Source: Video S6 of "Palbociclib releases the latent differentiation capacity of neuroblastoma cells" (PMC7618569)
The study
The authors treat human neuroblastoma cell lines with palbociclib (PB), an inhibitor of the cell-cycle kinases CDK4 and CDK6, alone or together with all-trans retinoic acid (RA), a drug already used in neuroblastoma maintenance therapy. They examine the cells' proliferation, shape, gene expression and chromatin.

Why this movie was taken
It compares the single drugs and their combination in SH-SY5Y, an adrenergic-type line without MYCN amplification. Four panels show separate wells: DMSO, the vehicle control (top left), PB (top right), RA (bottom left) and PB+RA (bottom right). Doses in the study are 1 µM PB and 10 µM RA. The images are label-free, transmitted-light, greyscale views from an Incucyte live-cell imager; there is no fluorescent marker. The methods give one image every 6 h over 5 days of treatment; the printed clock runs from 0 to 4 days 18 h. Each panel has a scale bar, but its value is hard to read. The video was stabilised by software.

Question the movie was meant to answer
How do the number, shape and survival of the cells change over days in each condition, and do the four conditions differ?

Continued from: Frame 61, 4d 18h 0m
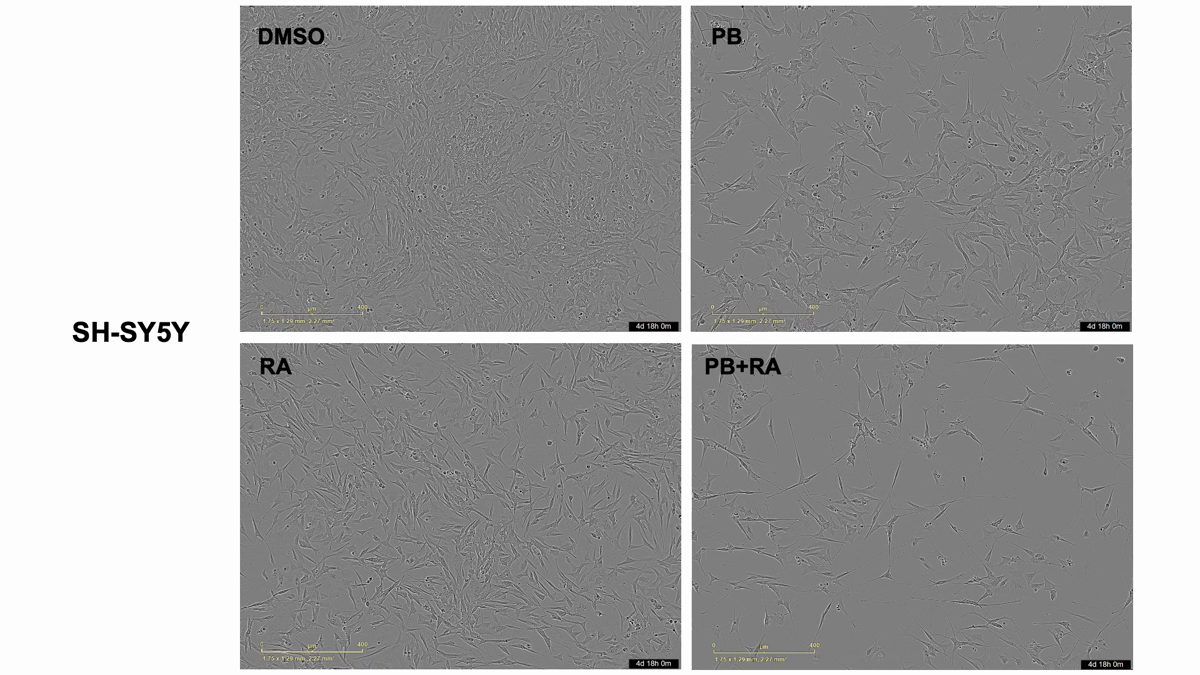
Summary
SH-SY5Y cells cycle when CDK4/6 inactivates RB. Palbociclib blocks these kinases, while RA acts more slowly through RAR-driven transcription. At 0d, cells in all wells were short spindles or triangles, PB most crowded and PB+RA sparsest. By 1d cover had risen by nearly half or more in every well, probably because cells past the restriction point finished dividing while others spread. The wells separated from about 1d 12h to 2d. DMSO and RA cells had each roughly tripled their cover by 2d 18h; DMSO cells then went on to about nine-tenths of the surface, overtaking RA cells near 3d 6h, while RA cells slowed sharply and ended near three-quarters. PB cover paused at about 38% from 1d 12h, then crept to 55%; PB+RA cover stayed near 29% after 2d. PB+RA cells put out long, fine processes from the first day, beside patches of flat cells. Cells in every well kept moving and exchanging contacts.

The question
The movie largely answers it for growth and partly for shape. Relative to its own start, cover rose about 5-fold in DMSO, 4-fold in RA, 2.4-fold in PB and 2-fold in PB+RA, and only PB+RA showed no gain after 2d. Sustained arrest is the likely cause; palbociclib slows SH-SY5Y growth in other work (PMC4518532). Cycle state is not visible, and cover mixes number with cell size. Shape differs: PB cells are broad, RA cells slender and aligned, and PB+RA cells the most process-bearing by eye, although long processes also occur under PB and occasionally in DMSO. Survival is poorly resolved. Most cells stay attached, but granular clumps that stay in place for a day or more in RA and PB+RA suggest scattered death. One field per condition and PB+RA's sparse start limit the comparison between PB and PB+RA.

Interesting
RA cells slow after about 2d 18h while bare space remains. This could mean delayed cycle slowing by RAR-driven transcription, or narrower cells hiding continued division. Confidence is moderate. Nuclear counts with timed EdU pulses would separate these.

PB cover creeps up by nearly half after 2d, while PB+RA cover does not. PB cells may enlarge in G1, as other cells do under palbociclib (PMC10912267), or escape arrest, while RA closes the cycle or narrows the cells. Confidence is high for the cover difference, low for the cause. Nuclear counts, cell volume and senescence-associated β-galactosidase, with washout, would test it.

Long processes in PB+RA are not all fleeting. One grew from about 150 to 400 µm between 6 h and 1d and lasted to 1d 18h; another was traceable from 2d 18h to 4d 12h. Others, such as the cross-shaped group at 3d 18h, rearranged within hours. Neurite-like outgrowth and tethers between motile cells probably coexist. Flat cells beside them fit the mixed fates reported for this line under the combination (PMC12676116). Imaging every few minutes with sparse membrane labelling, then staining for βIII-tubulin and growth-cone actin, would distinguish these.

